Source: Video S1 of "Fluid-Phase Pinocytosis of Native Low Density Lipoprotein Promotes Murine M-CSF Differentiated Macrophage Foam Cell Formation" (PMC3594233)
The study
The authors grow macrophages from mouse bone marrow for about a week with the growth factor M-CSF, and test how the cells take up native low-density lipoprotein (LDL) and which cell components are involved, using inhibitors and mutant mice. One process they examine by microscopy is macropinocytosis, the uptake of extracellular fluid into large vacuoles.

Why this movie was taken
It is the vehicle control for a companion movie with GW2580, an inhibitor of the M-CSF receptor tyrosine kinase. Wild-type macrophages were kept 30 min with DMSO vehicle, without serum or M-CSF, then given fresh serum-free medium with M-CSF (50 ng/ml) and DMSO; filming took place during this second 30 min. Single panel, phase contrast, 20X objective, 37°C; no fluorescent marker, so grey levels are optical contrast only. One image every 10 s for 30 min (180 images; the file repeats some frames). No clock or scale bar in the frames.

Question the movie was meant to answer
What do the edges and interiors of the macrophages do during 30 min with M-CSF and no inhibitor, and do any vacuoles appear, change or disappear?

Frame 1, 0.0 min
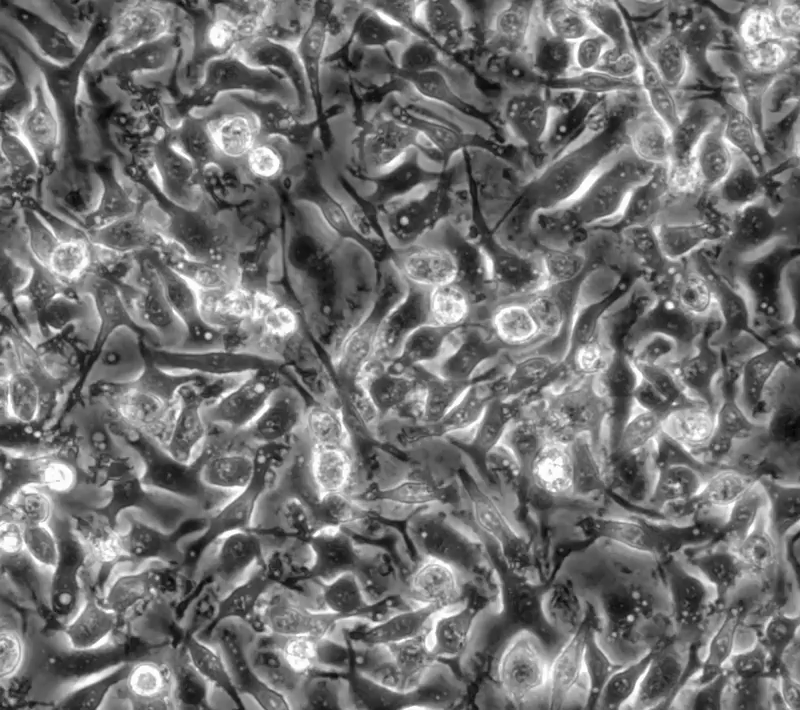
These bone marrow-derived macrophages form a crowded adherent layer, and the experiment probes how their M-CSF receptor, a tyrosine kinase, drives fluid uptake when nothing blocks it. In macrophages generally, M-CSF binding activates the receptor and, through PI3-kinase and Rac, actin polymerisation that pushes up membrane ruffles. Some ruffles fold back and fuse, sealing extracellular fluid, with any dissolved LDL, into macropinosomes. These normally move inward, shrink and merge with each other, endosomes and lysosomes. Thirty minutes without growth factor should have lowered this signalling, so M-CSF's return should restart it.

At this first time point the macrophages are viable-looking and well spread: many are elongated with long processes, others flattened into broad, thin sheets. Rounded, highly refractile cells lie among them, probably loosely attached, dividing or dying; phase contrast cannot say which. Several cells already hold round, pale vacuoles, some beside the nucleus and others in processes, as expected of fluid-filled compartments, although lipid droplets could look similar. Dark, jagged folds at some cell margins are probably ruffles or retraction fibres. The vacuoles may predate M-CSF or reflect an early response, because the delay before filming is unknown; a single frame cannot show whether edges are active.

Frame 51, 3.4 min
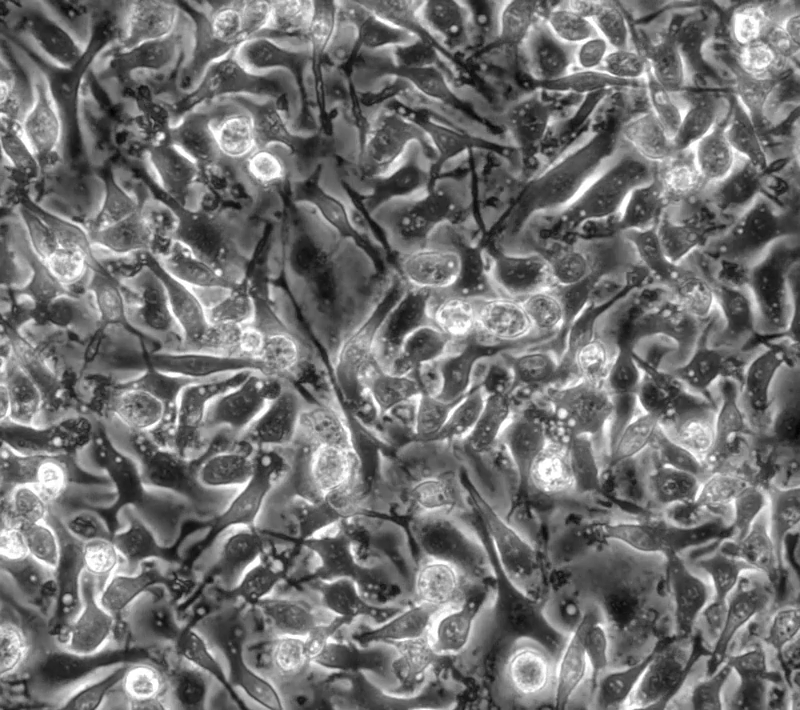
The macrophages are remodelling their edges vigorously, as expected when actin-driven ruffling is active with M-CSF present. Dark, knobbly folds at cell margins and process tips change shape within about half a minute, which favours ruffles over the retraction fibres I left open earlier, while most long cell bodies hardly shift. Contraction runs alongside this: one spindle-shaped cell near the centre withdraws both its ends by about 1.7 min and stays compact, and a teardrop-shaped cell rounds up, through detachment or perhaps entry into mitosis.

Some rounded cells do the reverse, becoming less refractile and showing granular interiors, so they are probably alive and re-spreading.

One uptake event can be followed almost completely. In a broad, thin margin beside the teardrop-shaped cell, folds curl into a ring by 1.5 min that becomes a round, pale vacuole by 1.8 min. A second ring rises against it at 2.2-2.5 min, and by 3.0 min a single larger vacuole has taken the place of both. This matches the known course from marginal ruffle to circular cup to macropinosome [PMC4310286], probably followed by fusion, although the sealing itself is too fine to see. Without the inhibitor movie, M-CSF dependence remains an inference.

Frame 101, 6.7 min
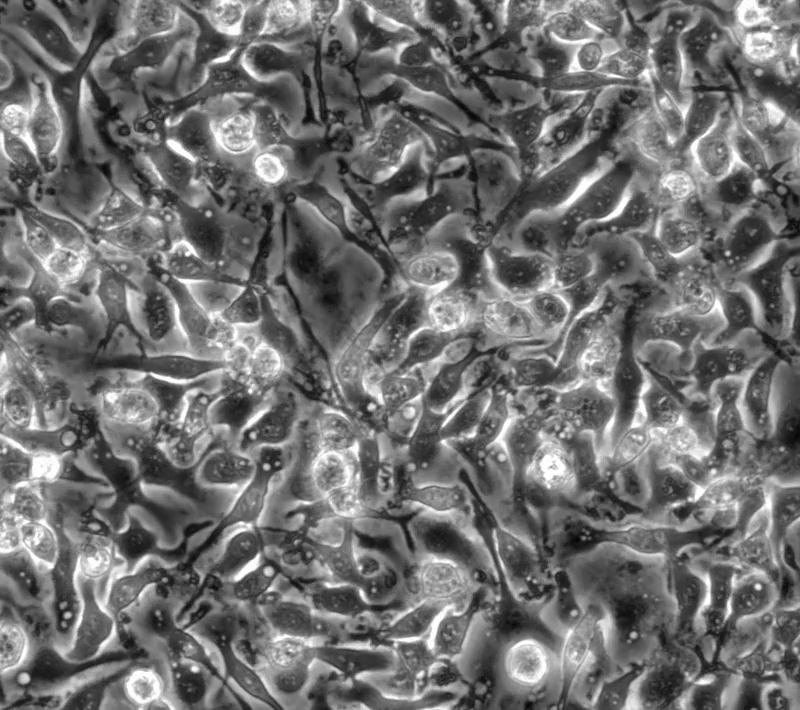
The macrophages keep ruffling, and one now links an active edge to vacuole enlargement. A pale vacuole lies behind the knobbly, ruffling tip of its process; from about 4.2 min small pale bodies among the folds press against it, and by 5.7-6.0 min it is roughly half again as wide. It persists to 6.7 min while the ruffles beside it keep changing shape. This suggests that small macropinosomes are fusing with it, or that a new one is taking its place; neither closure nor merger is resolved, and flattening could add to the change.

Elsewhere a compartment travels inward. In a thin cell margin near the lower left, folds at 3.7-4.2 min and again at 5.0 min give way to a round vacuole by 5.7 min, which joins two small vacuoles near the cell centre by 6.0-6.7 min without merging with them. In a neighbouring elongated cell, a second vacuole appears at the ruffling end by 4.8 min and a third by 5.7 min, while the first shrinks. Turnover is therefore uneven, and nearness alone does not guarantee fusion.

Several rounded cells flatten and turn granular, while a few stay strongly refractile. Ruffling shows no sign of slowing, consistent with continuing receptor signalling.

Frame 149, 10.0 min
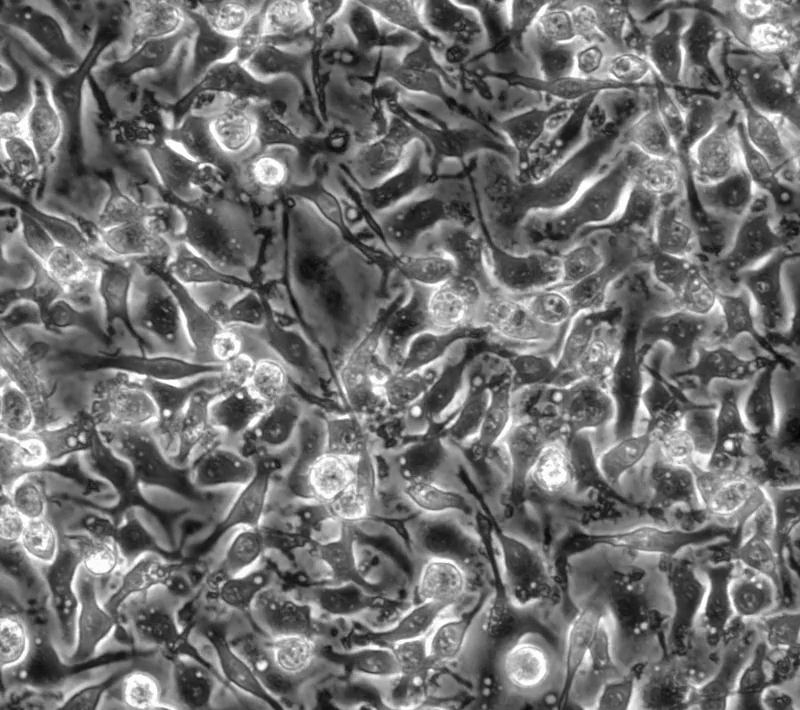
The macrophages keep turning vacuoles over beside active ruffles. The large vacuole behind the process tip becomes smaller between 6.7 and 8.0 min, and by 8.3 min a second pale vacuole lies next to it, on the side of the folds; the pair stays separate to 10.0 min as the adjoining folds keep remodelling. Macropinosomes elsewhere shrink as membrane and fluid leave them, so this probably shows one compartment maturing while another forms. Division of the first, or movement of an existing vacuole into focus, could look the same.

At another process tip, the ruffling membrane forms a dark ring around a pale centre by 10.0 min. A pale vacuole already lay behind these folds at 8.3-9.0 min, before they covered it and opened into a bright crescent at 9.3-9.8 min, so the ring may be a new macropinocytic cup or folds wrapping over the older vacuole; closure is not resolved.

Rounding now offsets some of the re-spreading: several cells become more compact and refractile, while others flatten further. Cortical contraction or weakened adhesion could explain this, so spreading is neither uniform nor one-way. Ruffling remains strong, consistent with continued M-CSF signalling.

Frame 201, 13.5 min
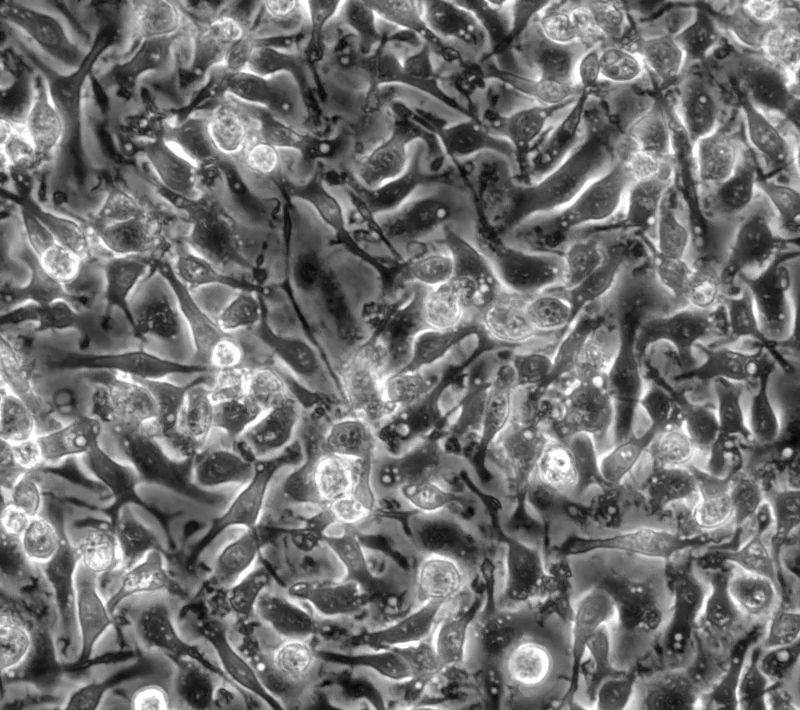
The macrophages are still forming and reshaping vacuoles at ruffling edges, and the best candidate for uptake has progressed. The dark ring at the process tip holds a distinct, round, pale vacuole from about 10.8 min; the ring then thins and the vacuole becomes smaller and brighter to 13.5 min, as expected of a macropinosome concentrating after closure. A second example starts where no vacuole was visible: in a thin cell near the left side, folds at 12.2-12.5 min gather into a closed dark ring by 12.7-13.0 min, and by 13.3-13.5 min a large, round, pale compartment fills it with a smaller one beside it. Ruffle to ring to vacuole therefore takes about a minute, although sealing itself is not resolved.

Vacuole loss runs in parallel. At the first ruffling process tip the older of the two vacuoles dims and shrinks beside the newer one by about 11.2 min, leaving one, through fusion or fluid loss. Near the central ruffles a bright vacuole shrinks from about 11.8 min to a small spot, while a new, larger one appears among the neighbouring folds by 12.3 min.

Some refractile cells flatten while others round up, so cortical contraction and spreading still coexist.

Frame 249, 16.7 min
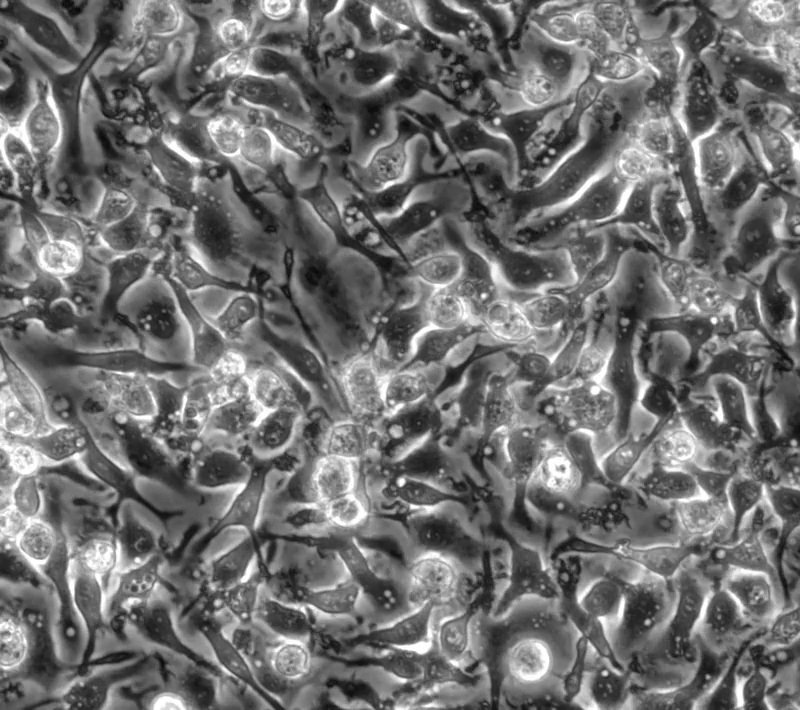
The macrophages are still ruffling and keeping the vacuoles they form. In the thin cell near the left side, the compartment that followed the dark ring remains round to 16.7 min with its smaller neighbour touching it; the two do not fuse, although folds cross the larger one at 14.5 and 15.3 min. The group between two slender processes above the centre is reorganised rather than stable: a single ringed vacuole and folds at 13.5-14.6 min become loose folds by 15.0-15.5 min, then a tight set of small round vacuoles beside a larger one by 16.3-16.7 min. Continued ruffling and uptake could produce this.

Ruffling can also stay local: one dark, folded patch right of centre changes outline every half minute but barely moves, consistent with repeated actin assembly at one membrane site, and a pale vacuole sits among its folds throughout. In the thin sheet beside it, a separate fold forms a ring by 16.0-16.7 min, probably another cup. The spindle-shaped cell below thins at its neck, where a bright, jagged fold appears by 16.2 min, probably buckled or retracting membrane.

Another cell rounds up and becomes refractile by 15.5 min. Persistent remodelling fits continued M-CSF signalling.

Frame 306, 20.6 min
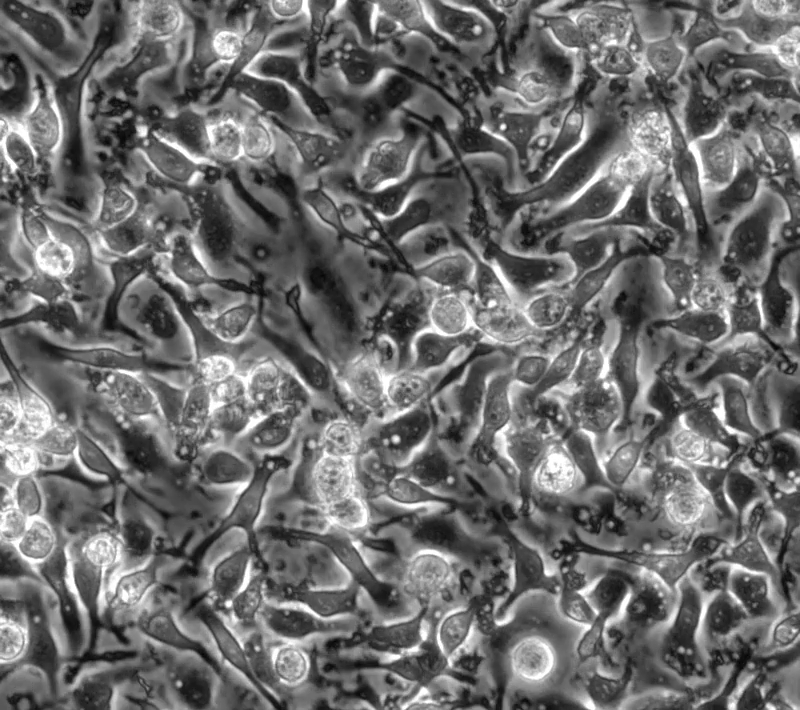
The macrophages now give the clearest evidence of uptake, because two vacuoles form in thin sheets where none was visible before. Right of centre, the ring beside the folded patch becomes a round, grey compartment with a dark rim by 18.0 min, then drifts across the sheet, shrinking and brightening to a compact vacuole by 20.3 min. In a very flat cell above and left of centre, a small fold at 18.5 min curls into a ring by 19.3-19.7 min, and a round compartment stands alone there by 20.0 min. The sequence of ruffle, ring and free, shrinking vacuole is what a sealed macropinosome should show, although the closing neck is too small to see.

The folded patch itself keeps reshaping around its vacuole and gains further pale, round compartments by 19.8-20.6 min. Nearby, a broad margin throws up looping folds by 17.4-18.0 min that largely collapse by 20.0 min, so actin assembly comes in local bursts. Beside a granular cell, dark folds curl around a vacuole already there at 16.7 min, so this is not simply a new cup.

The group above the centre falls to two vacuoles by 20.6 min. The spindle-shaped cell's bright neck fold fades by about 20.2 min without the neck breaking, suggesting transient membrane buckling.

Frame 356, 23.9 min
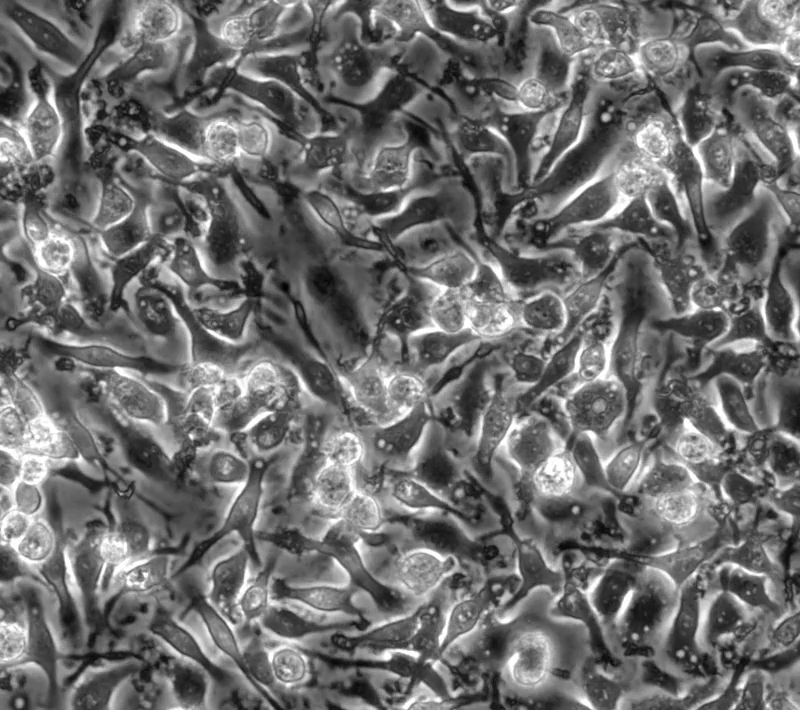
One macrophage now appears to be dividing. The cell near the lower edge that rounded up early stays spherical to about 21.3 min, then lengthens and is notched on one side from 21.7 min; by 23.9 min the notch is deep and bright. An actomyosin furrow tightening after mitotic rounding would do this, though blebbing or death is not excluded.

Macropinocytosis continues around it. The vacuole formed in the very flat cell travels inward to the edge of the granular region around the nucleus by about 22.5 min, becoming smaller and brighter, as expected of a maturing macropinosome. At the upper process tip of a branched cell left of centre, a round vacuole already distinct at 20.6 min hardly changes, while a new fold curls round a pale centre there at 22.2-22.5 min and vanishes by 22.8 min. Cups that fail to close can dissolve in this way [PMC4310286]. Beside the granular cell, the curled folds subside by about 21.5 min and leave several small pale compartments. The granular cell itself shows a round central vacuole from about 22.8 min with smaller ones around it by 23.9 min, a rosette that may arise by uptake or fusion.

The lowest of three stacked rounded cells flattens.

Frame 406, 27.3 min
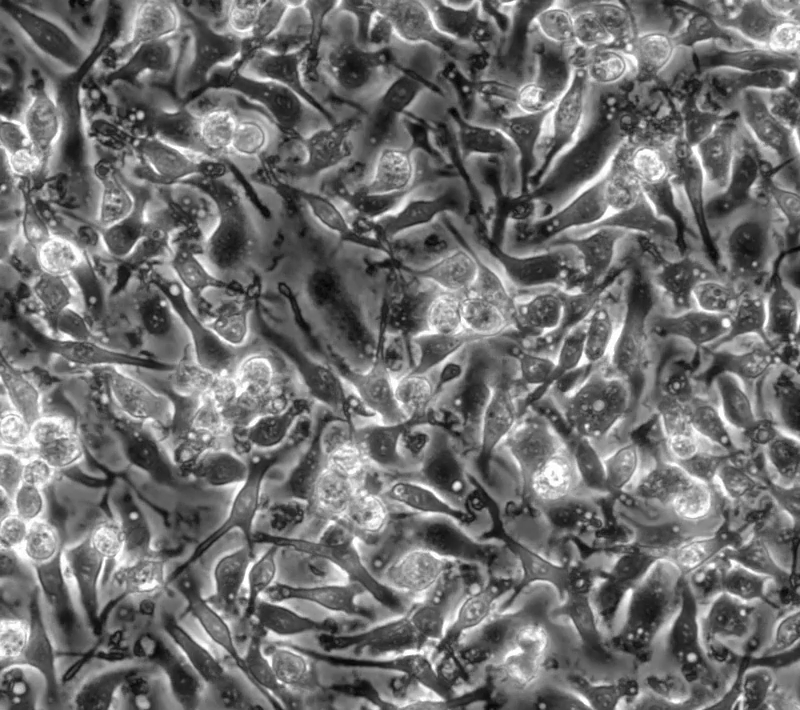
The macrophages are still ruffling and gaining vacuoles late in the M-CSF period. Below a strongly refractile cell right of centre, a second pale vacuole leaves the dark folds at 24.0-24.3 min and stacks against the older one by 25.0 min, while the folds beside them stay active; a short row is present by 27.0 min. Nearby, a process tip holding one ringed compartment at 23.3 min shows two by 25.3 min. In an elongated cell near the lower right, one of two vacuoles swells beside active folds between 24.3 and 25.7 min as its neighbour shrinks, leaving one large vacuole by about 26.3 min. Fusion with new macropinosomes, or transfer from the neighbour, could explain that growth; no merger is resolved.

The rosette's large central vacuole persists to 27.3 min with small compartments still around it, docked or exchanging membrane.

The dividing cell's furrow deepens until two bright lobes are joined by a narrower waist at 27.3 min, which strengthens the reading of cytokinesis. Other shape change remains two-way: a rounded cell above the rosette elongates within about half a minute, whereas a polygonal cell above centre and the spindle-shaped cell with the thin neck contract by 27.3 min. Sustained ruffling fits continued receptor signalling without inhibitor.

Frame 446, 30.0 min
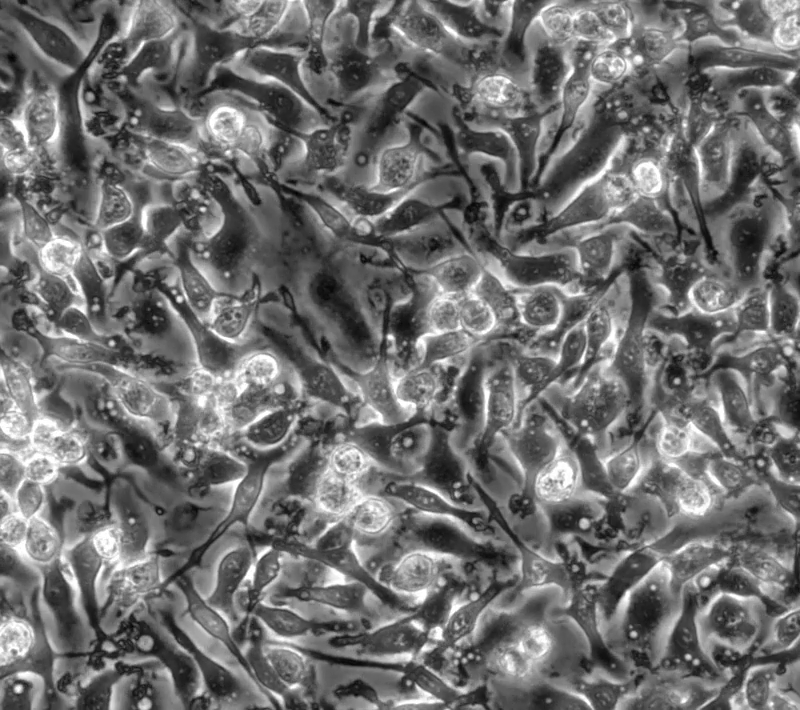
The macrophages are still ruffling and reshaping vacuoles at the end of filming, with no sign of slowing. In a thin margin near the centre, a patch of dark, churning folds opens around a pale centre at 28.0 min and holds a compact, round vacuole from 28.7 min that persists to 30.0 min, the ruffle-to-vacuole sequence once more; it lies among marginal folds, so it is not the nucleus. Where processes meet right of centre, folds arch over at 27.3-28.2 min and settle into a dark ring with a bright centre, but a round vacuole was already there at 27.3 min, so this is probably an older compartment slowly shrinking as ruffles play over it.

The rosette's large central vacuole dwindles from about 28.3 min and is no longer distinct by 29.3 min, through shrinkage, fusion or defocus, so loss still accompanies formation.

The dividing cell completes its change into two rounded lobes of similar size, touching at a narrow junction, which makes cytokinesis the best explanation.

Cortical remodelling is rapidly reversible: a refractile cell near the top flattens into an oval from 28.2 min, then becomes refractile again by 30.0 min. Sustained ruffling and vacuole turnover fit uninhibited M-CSF signalling.

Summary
In macrophages generally, M-CSF activates its receptor kinase, and PI3-kinase and Rac then drive actin-rich ruffles. Some ruffles curl into cups and close around fluid as macropinosomes, which move inward, shrink and fuse [PMC4310286]. These macrophages ruffled from the first minutes to 30.0 min without slowing, in local bursts at margins and process tips, while many cell bodies barely moved. Pale vacuoles were present at 0.0 min, and others formed where none had been visible: folds became a ring and then a round vacuole at 1.5-1.8, 12.5-13.5, 16.0-18.0, 18.5-20.0 and 28.0-28.7 min, mostly in thin sheets and each within about two minutes. One moved inward towards the granular region around the nucleus as it shrank; another two rings were replaced by one larger vacuole by 3.0 min. Other vacuoles swelled beside ruffles (4.2-6.0 and 24.3-25.7 min), shrank or vanished, including the rosette's centre by 29.3 min. Cells also rounded and re-spread, and one probably divided. All this fits continuing macropinocytosis under uninhibited M-CSF signalling, although fluid entry was not measured.

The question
The movie answers this largely. Edges remain active throughout: knobbly folds form, curl and collapse from the first minutes to 30.0 min, and the share of the field changing strongly every 30 s stays at 7-8%. Interiors turn over: vacuoles appear from ruffles at the times above, change size (growing 4.2-6.0 min, shrinking 6.7-8.0 min), and disappear (one of a pair by about 11.2 min, the rosette's centre by 29.3 min). Ruffle-to-vacuole sequences are followed repeatedly, but the moment of sealing and true membrane fusion are below what this image resolves, and some vacuoles beside ruffles are older ones being covered and uncovered. Without fluorescent fluid or LDL, uptake is inferred. This movie alone cannot show dependence on M-CSF. In the companion movie with the receptor inhibitor, edges change about a third as much (2-3% of the field) and vacuole-like spots are roughly a third as numerous, which supports dependence, although that is one field of a less crowded culture.

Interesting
1. One macrophage is very probably dividing. The teardrop-shaped cell near the lower edge rounds up by about 5 min, stays spherical to 21.3 min, is notched from 21.7 min and forms two similar lobes by 28-30 min. I am fairly confident that this is cytokinesis; blebbing or death is a weaker alternative. A DNA dye and longer filming would test it.

2. Ruffling recurs at fixed sites, and not every cup succeeds. The folded patch right of centre stayed active for minutes almost in place around vacuoles, whereas a curled fold at a branched cell's tip vanished by 22.8 min and left nothing. In other work, cups lacking a PIP3 spike dissolve [PMC4310286], so local PI3-kinase activity may decide the outcome here too; that cause is speculative. Live PIP3 and actin reporters with fluorescent dextran would test it.

3. Neighbouring vacuoles differ in fate. Two touching vacuoles in a thin cell stayed separate from 13.5 to 16.7 min, and a new vacuole reached two others by 6.7 min without merging, while elsewhere one of a pair shrank as the other grew. Different maturation states could explain this, or stable lipid droplets in some cases. Confidence is moderate. Pulse-chased dextran with Rab5, Rab7 and LAMP1 reporters, plus a lipid dye, would separate these.

